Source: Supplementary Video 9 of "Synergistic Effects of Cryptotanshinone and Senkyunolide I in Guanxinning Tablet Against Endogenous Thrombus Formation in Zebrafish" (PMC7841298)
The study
The authors use living zebrafish embryos to test Guanxinning Tablet (GXNT), a drug made from extracts of two medicinal herbs, and its compounds. Phenylhydrazine (PHZ) is the chemical used to induce thrombosis.

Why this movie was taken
It is one of a set on platelets that also includes an untreated embryo, a PHZ embryo and a PHZ embryo given aspirin. This one is a Tg(CD41:eGFP) embryo, in which platelets are labelled green. By the stated protocol it was kept in PTU to limit pigment, given GXNT (1 mg/ml) from 60 to 84 h after fertilization, washed, then given PHZ (0.75 µM) for 12 h. It was anaesthetised in Tricaine and imaged on an inverted fluorescence microscope. Single panel, 50 frames; the methods state recording at 50 frames per second. No printed clock or scale bar.

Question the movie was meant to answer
How do labelled platelets move, and how many pass along the vessel, in an embryo given GXNT before PHZ?

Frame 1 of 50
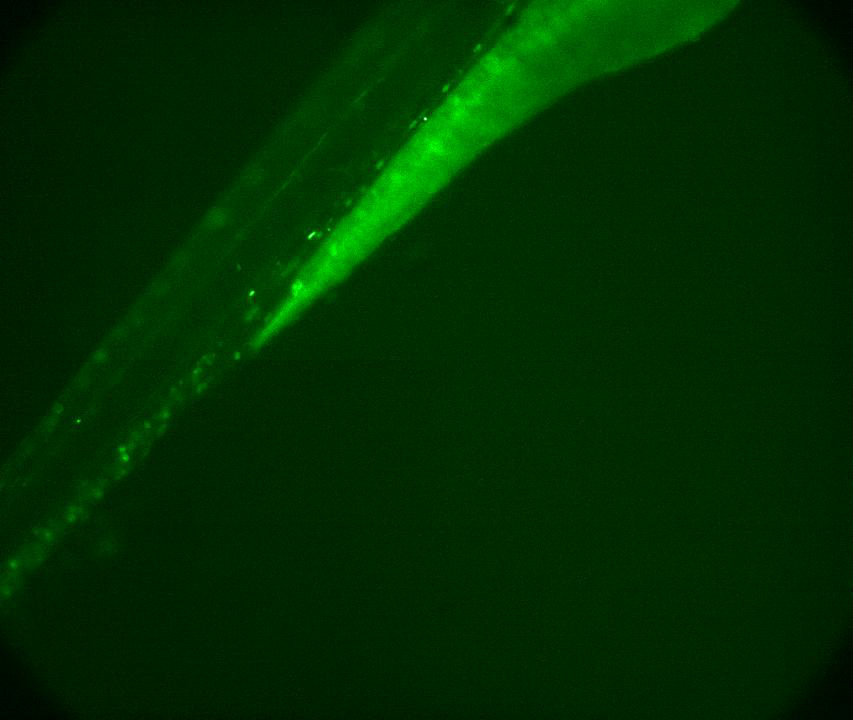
This larva, about four days old by the protocol, uses the CD41 promoter to drive eGFP in thrombocytes, the nucleated fish counterparts of platelets. In other work, mature circulating thrombocytes express it strongly and blood stem and progenitor cells weakly. The heart normally sends blood tailward through the dorsal aorta, and it returns through the caudal and posterior cardinal veins just beneath. PHZ is known to injure red cells oxidatively, which can promote clotting and trap thrombocytes in the veins. The test is whether prior GXNT keeps these cells circulating, though the treatment cannot be verified from the image.

The yolk extension glows broadly, probably mostly from yolk autofluorescence, and tapers toward the vent with the head beyond its wider end. Behind the vent, many dim, clustered cells line the ventral tail, where the caudal hematopoietic tissue lies; many are probably resident progenitors rather than a clot. Separate labelled cells also line the dorsal edge of the yolk extension, near the axial vessels, with a few much brighter ones that are candidate thrombocytes. Some look elongated, perhaps from movement during exposure. No large, solid aggregate is evident, but one frame cannot distinguish circulating cells from attached ones or establish flow.

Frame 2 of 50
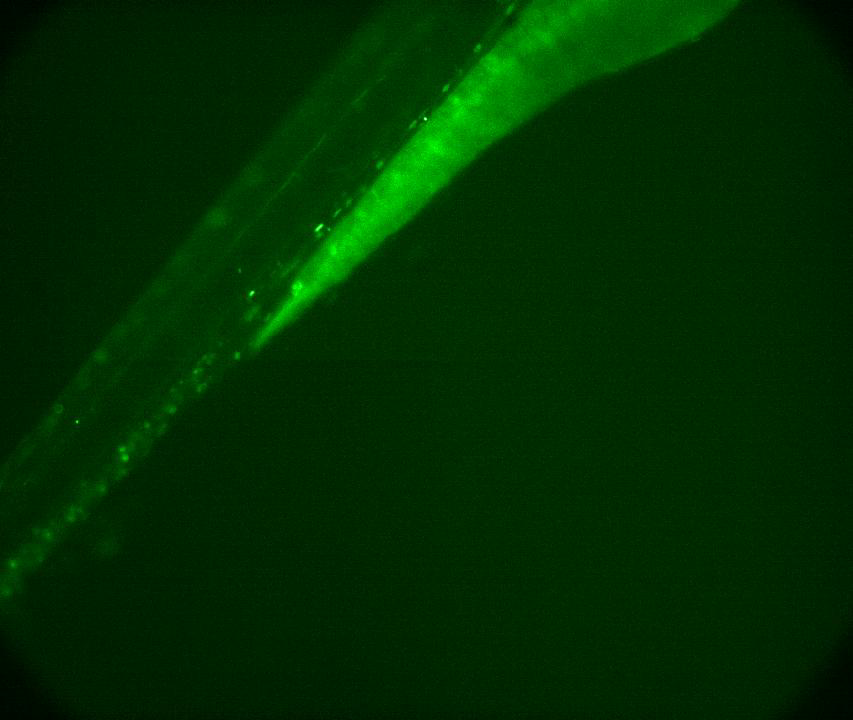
Blood is still returning to the heart through the axial vein, and it carries thrombocytes with it. The brightest cell beside the yolk extension moves headward by about its own length, and a dimmer elongated cell just ahead of it shifts the same way. Farther back, one cell in the ventral tail also appears to slide headward past fixed neighbours. Headward travel along this ventral path fits the caudal and posterior cardinal veins, so these cells are circulating and their elongated shape is probably partly motion blur. If the stated 50 frames per second holds, a cell length in about 20 ms is brisk flow.

Most labelled cells hold position, including another bright one near the vent and most of the hematopoietic tissue. Resident progenitors, adherent thrombocytes and briefly slowed cells all remain possible. The vein is therefore not fully blocked here, but one step cannot show that GXNT preserved this flow.

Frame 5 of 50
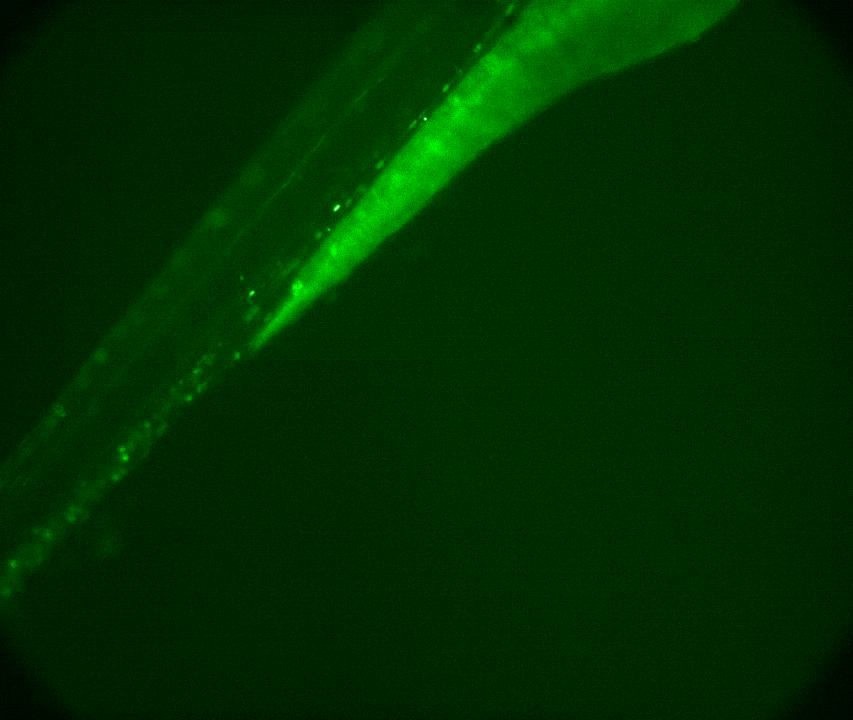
Blood keeps flowing along the vein, and labelled cells now also seem to move through the small trunk vessels that link artery to vein. The bright thrombocyte beside the yolk extension advances headward in nearly equal steps, covering roughly two to three of its own lengths in about 60 ms if the stated rate holds. It passes dimmer cells that stay put. At least one cell in the ventral tail also keeps travelling headward past fixed neighbours, so moving blood reaches the hematopoietic tissue.

A small labelled cell in the dorsal tail barely moves at first, then climbs dorsally, across the body axis. This fits an arterial intersegmental vessel, where heartbeat and narrow calibre probably make transit uneven. Near the vent, a faint cell drifts ventrally, perhaps down a venous segment. The bright cell just below it does not move, so it may be adherent or resident. Flow past these fixed cells argues against complete blockage, but not against partial trapping.

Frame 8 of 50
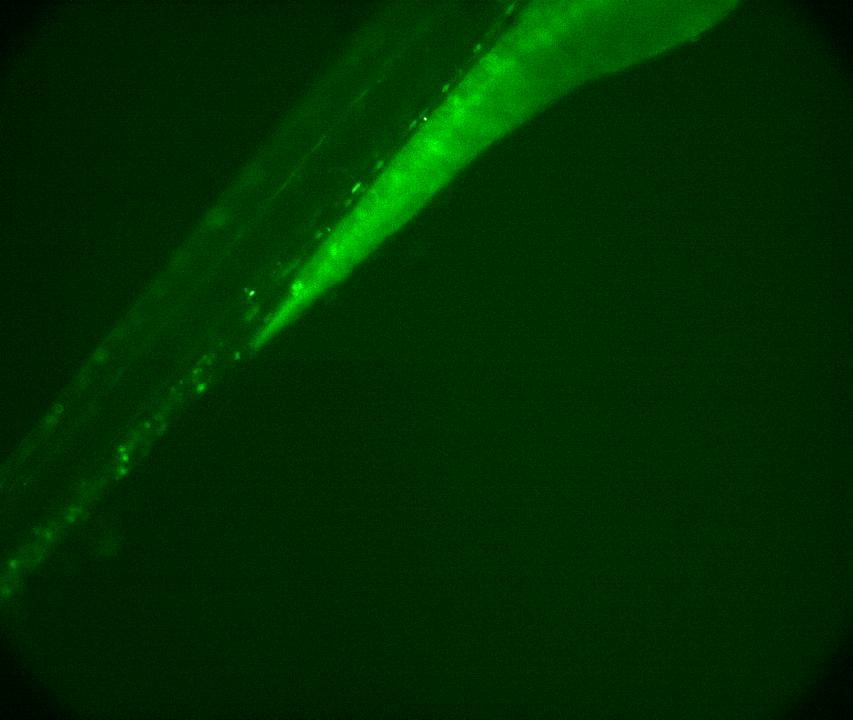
Blood pulses down the aorta while the veins return it more evenly. Just dorsal to the vein, a faint labelled cell makes a jump tailward and then almost halts, as expected of a thrombocyte in the dorsal aorta between heartbeats. The bright thrombocyte beside the yolk extension takes one short headward step and then longer ones, ending as a streak that fits faster motion during exposure. A weak pulse reaching the vein or a shift toward the faster mid-stream could explain this.

In the dorsal tail, the climbing cell reaches the dorsal edge of the trunk and turns tailward, so it has probably passed from an arterial intersegmental vessel into the dorsal longitudinal vessel.

In the ventral tail, one cell still slides headward past fixed neighbours. Another creeps toward a stationary pair in shorter steps. Slower flow near the wall, the branching channels of the caudal venous plexus or brief adhesion could each explain this. Near the vent, the faint cell drifting ventrally comes up beside the fixed bright cell, still moving in small steps. No aggregate is visibly growing.

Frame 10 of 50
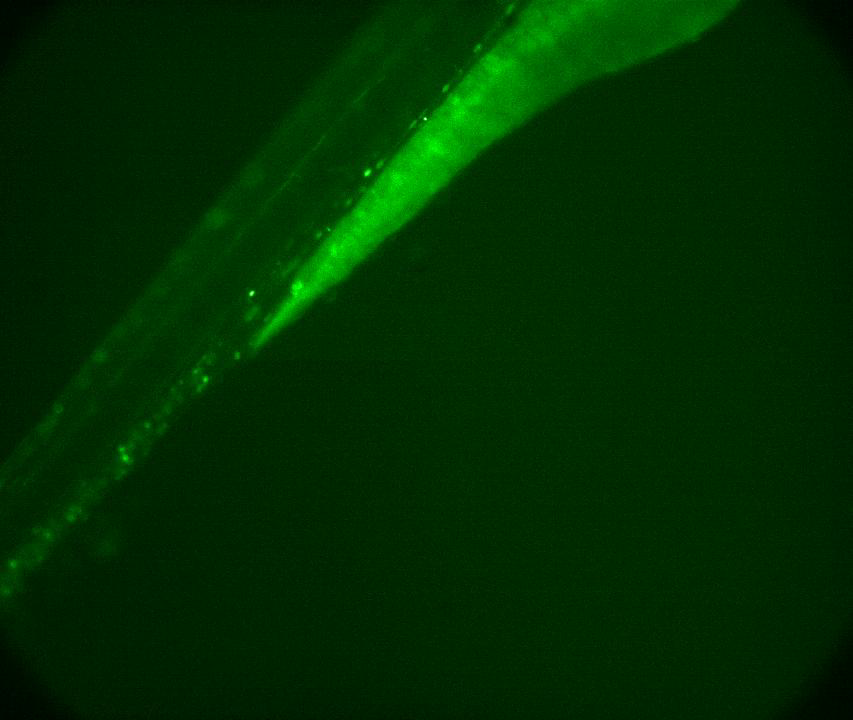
An arterial stroke and a venous slowing coincide here, so the two limbs of the circulation do not speed up together. The faint cell in the dorsal aorta makes two long dashes tailward. The bright thrombocyte beside the yolk extension keeps moving headward, but its second step is shorter than its first, and it changes from a streak to a compact spot. Speed and blur falling together support the earlier reading that its elongation was largely motion.

In the ventral tail, what looked like one bright cell separates into a stationary cell and a thrombocyte moving headward past it, so the two had only overlapped and the mobile one was not held there. Farther back, the creeping cell reaches the stationary pair and its last step lengthens to more than twice the one before, so it is moving on past them rather than sticking. The faint cell near the vent crosses its fixed bright neighbour in small steps without stopping. The dorsal-tail cell keeps travelling tailward along the dorsal edge of the trunk.

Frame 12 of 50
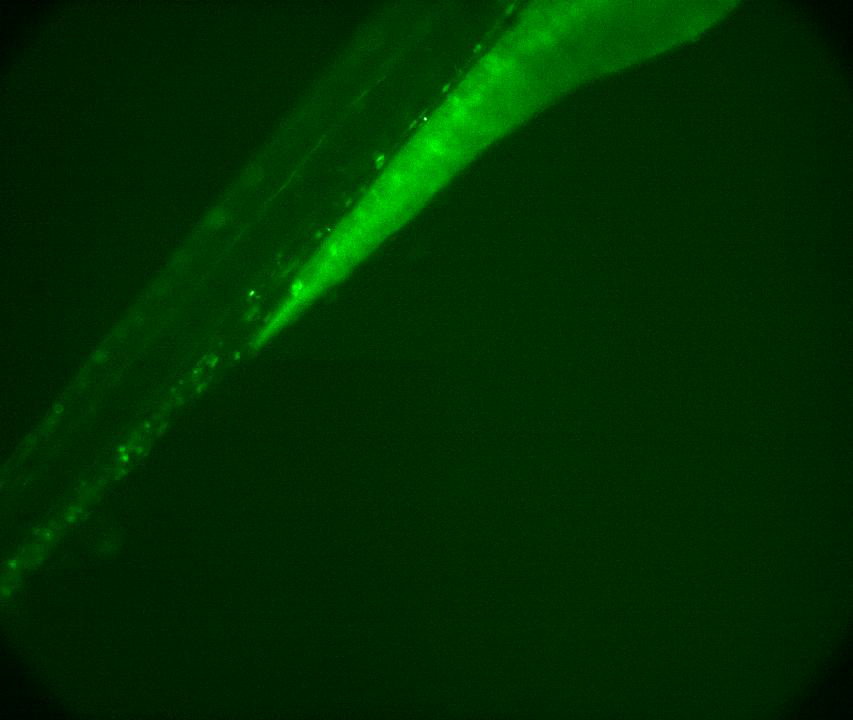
Venous flow carries thrombocytes on past fixed cells. The bright thrombocyte beside the yolk extension takes two headward steps, the second about a third longer, then overlaps the dim stationary cell that lay ahead of it. They now look like one object, but this is an encounter rather than evidence of adhesion, because the mobile cell was speeding up as it met it. In the dorsal aorta, the faint cell has meanwhile slowed to short tailward steps, so the stroke that drove it has passed.

In the ventral tail, the mobile thrombocyte clears its stationary neighbours in lengthening steps, moving headward and slightly dorsally, probably along a channel of the caudal plexus toward the main vein. Farther back, a small labelled cell emerges headward of the stationary pair. It is the creeping cell, which was slowed rather than captured. Near the vent, the faint drifting cell slips out from beside the fixed bright cell. The fixed cells themselves gather no visible cluster.

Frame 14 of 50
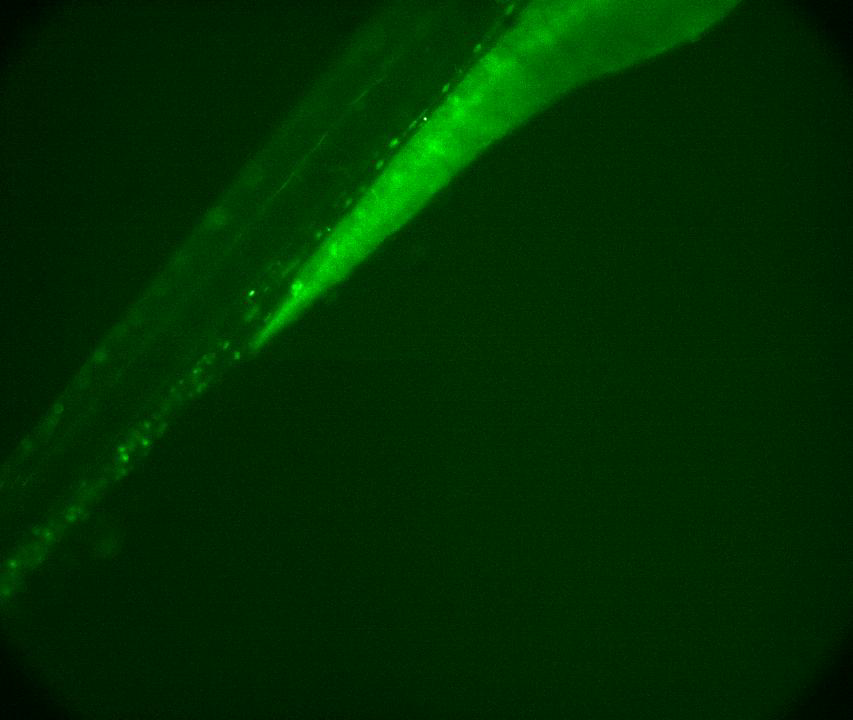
Thrombocytes are passing resident or attached cells without being caught, so the encounter beside the yolk extension was a pass rather than an adhesion. The bright thrombocyte separates from the dim stationary cell and continues headward in two similar steps, while that cell stays where it was. Any contact was too brief or weak to stop it, or the two lay at different depths in or near the vein.

In the ventral tail, the mobile thrombocyte also draws clear of its fixed neighbours and nears the vent, probably leaving the caudal plexus for the main vein. Farther back, the small cell ahead of the stationary pair keeps advancing, which strengthens the case for delay over capture. Near the vent, the faint spot moves headward away from the fixed bright cell. If it is the same cell that drifted ventrally, it may have turned from a venous segment into the axial vein.

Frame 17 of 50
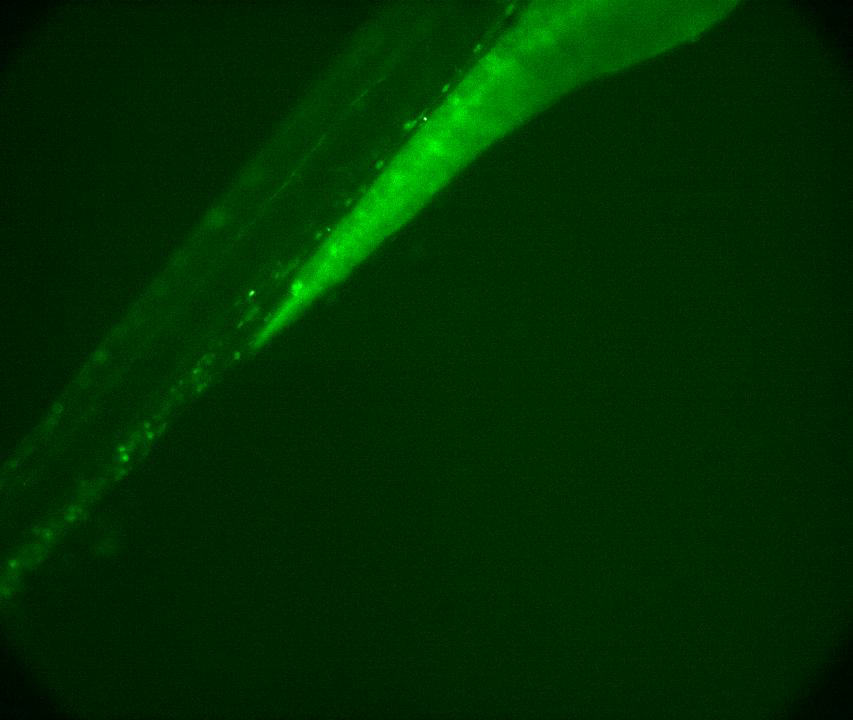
Venous blood is now carrying a second thrombocyte out of the tail and into the trunk. The cell leaving the hematopoietic tissue passes the vent in roughly even headward steps, having already quickened when it left the plexus. It is probably entering the posterior cardinal vein, where plexus channels converge. The bright thrombocyte upstream along the yolk extension takes shorter steps over the same frames, so no vein-wide surge is apparent. In the dorsal aorta, by contrast, the faint cell dashes tailward again and then slows, a second clear arterial stroke.

The bright venous cell now reaches another dim, stationary cell and begins to overlap it, which makes its outline unreliable as a sign of speed. After the earlier pass, this contact alone is not evidence of adhesion. Near the vent, the faint cell also keeps moving headward, toward dim fixed cells. In the dorsal tail, the small cell runs on tailward along the dorsal edge of the trunk, as expected in the dorsal longitudinal vessel. The bright fixed cell near the vent stays put, with no visible build-up around it.

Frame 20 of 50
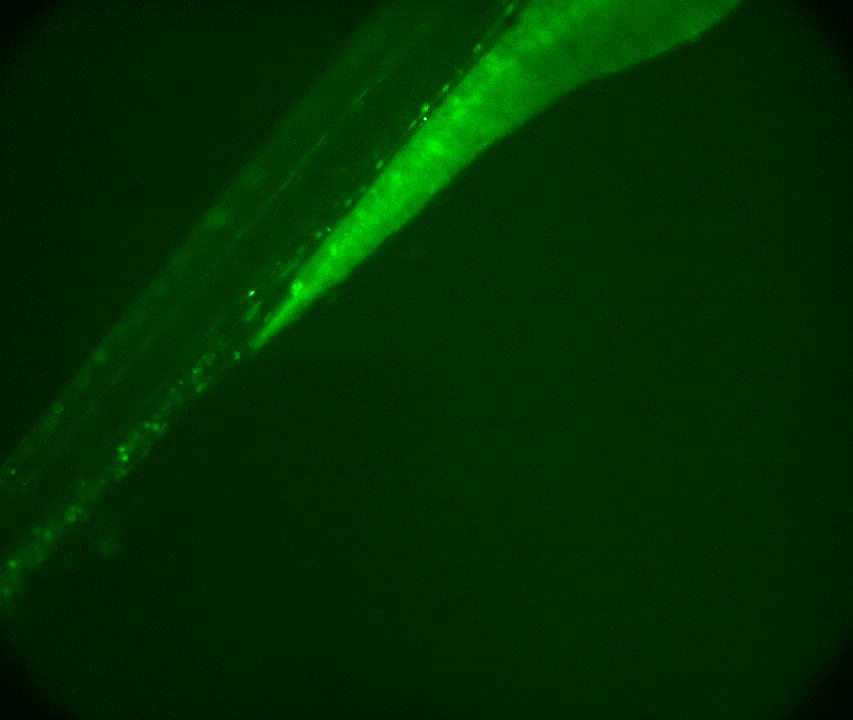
Two thrombocytes pass stationary cells without being held, so venous flow is still overcoming any contact between them. Beside the yolk extension, the shared outline separates into a brighter cell that keeps moving headward in roughly similar steps and a dimmer one left behind. Two passes in a row make general stickiness of this cell unlikely, although travel at different depths would also prevent capture.

The second thrombocyte crosses the elongated labelled patch just below the fixed bright cell. The patch brightens as it overlaps, but the cell's own steps lengthen slightly and it reaches the headward end, so it is being carried through, not slowed. Farther headward, another faint moving cell, the one that drained down near the vent, travels past dim fixed ones.

In the dorsal tail, the small cell slows almost to a stop at the tailward end of its run along the dorsal edge. It is probably at the junction where the dorsal vessel meets a venous intersegmental vessel. The bright fixed cell remains in place and no aggregate visibly grows.

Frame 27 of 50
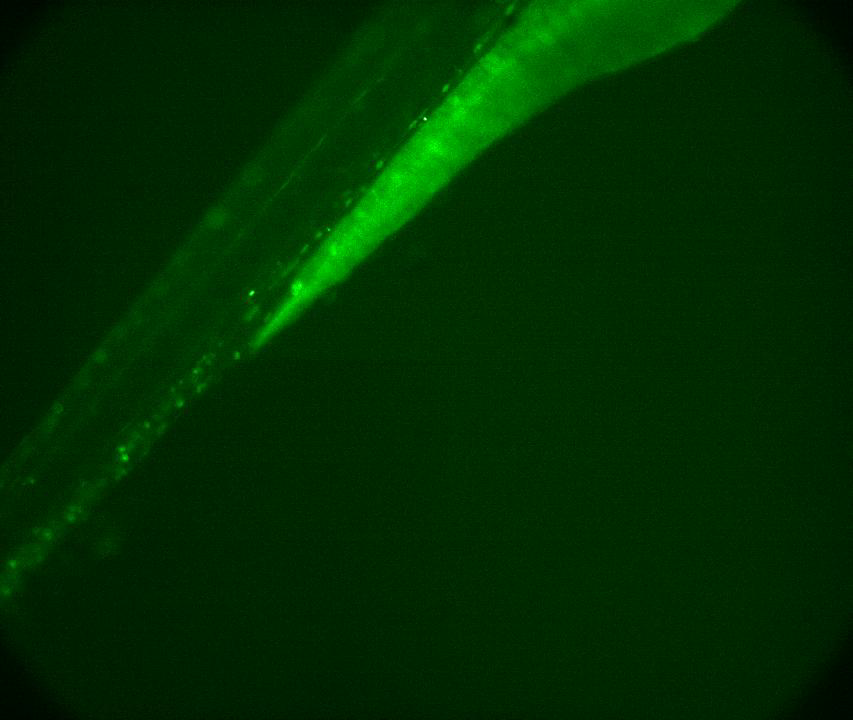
Thrombocytes keep moving through the aorta, vein, tail plexus and small trunk vessels. The bright one beside the yolk extension passes a third stationary cell, leaves it in place, and goes on to cross a fourth while growing dimmer and blurred, probably because the vein there lies out of focus. These passes again argue against firm capture.

Near the vent, the second thrombocyte emerges headward of the elongated patch and runs on along the vein, so their overlap was a pass. Farther back in the hematopoietic tissue, a bright cell now stands clear headward of a cluster. It is the cell that had crept up to the stationary pair earlier, still drifting slowly through the plexus. In the dorsal aorta, the faint cell dashes past the vent level into the tail in two surges with a slow spell between them.

In the dorsal tail, the small labelled cell first hardly moves, then drifts ventrally, as expected in a venous intersegmental vessel. It is the cell that climbed earlier: it crossed along the dorsal edge between two segments, so reversed flow is not needed to explain it. No aggregate visibly builds.

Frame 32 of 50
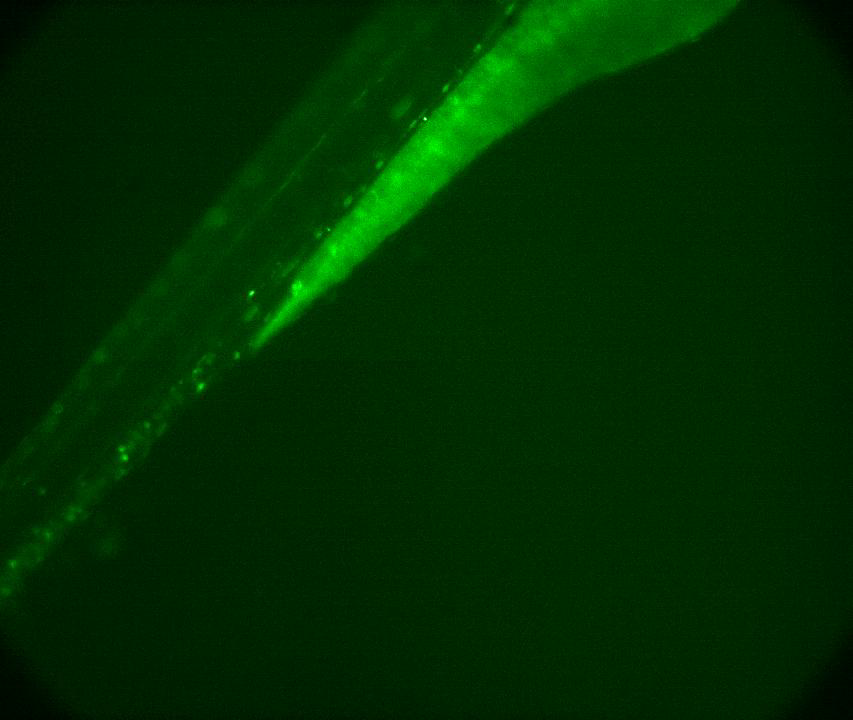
The heart's arterial stroke is now much easier to see, because a brighter body than the earlier faint cell has entered the dorsal aorta. This large, soft-edged labelled body travels tailward, against the venous traffic. It slows first, then takes two steps that are two to three times longer. This fits a thrombocyte driven by a new systolic pulse. Its size is probably defocus and motion blur, though a small clump cannot be excluded.

Venous return meanwhile continues. An elongated thrombocyte beside the yolk extension, the second one that came past the vent, moves headward until it overlaps stationary cells. In the hematopoietic tissue, the bright cell takes shorter steps and ends beside a dim resident. The second thrombocyte also slowed at this spot earlier, so a wider or branching channel is a likely cause. A delayed pulse or brief adhesion would look alike.

The small dorsal-tail cell keeps drifting ventrally, supporting venous drainage. So both limbs of the circulation carry labelled cells, without visible aggregate growth.

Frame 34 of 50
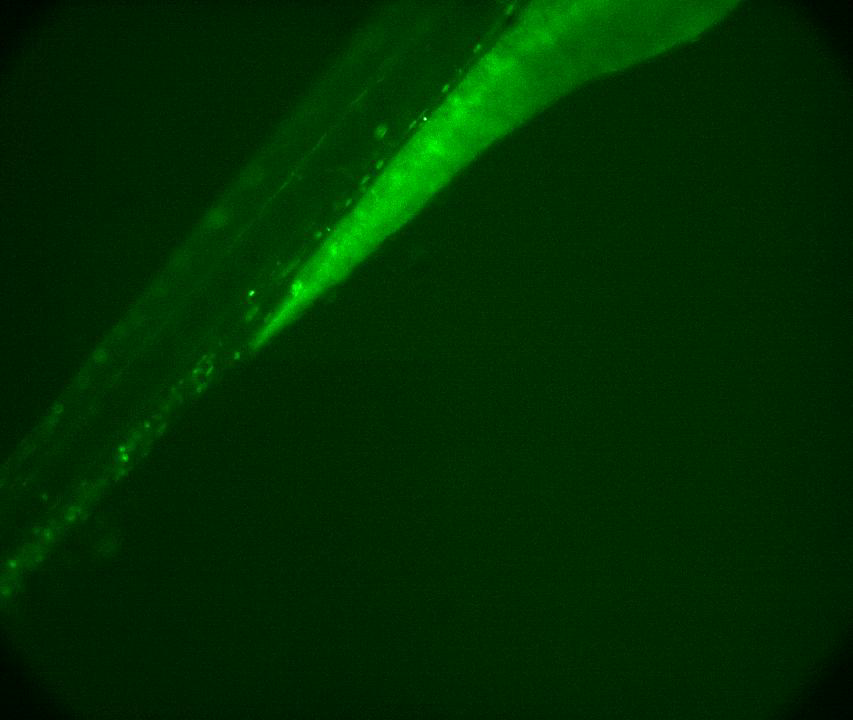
The arterial push is fading while venous return continues. The labelled body in the dorsal aorta still moves tailward, but its second step is about half its first, and it shortens from an oval to a nearly round spot. Its elongation was therefore probably motion blur. It remains large and soft-edged at lower speed, which suggests defocus, although a small clump is still possible.

In the hematopoietic tissue, the bright thrombocyte that had slowed beside a dim resident pulls away headward in longer steps, leaving the resident in place. This favours a brief slowdown over firm adhesion. The second thrombocyte quickened at the same point when it left the plexus, so entry into a faster channel explains the recovery better than a delayed pulse, which remains possible.

Beside the yolk extension, the second venous thrombocyte separates headward from a stationary cell in two similar steps, so that overlap was also a pass. The dorsal-tail cell drifts slightly ventrally, and no aggregate visibly grows.

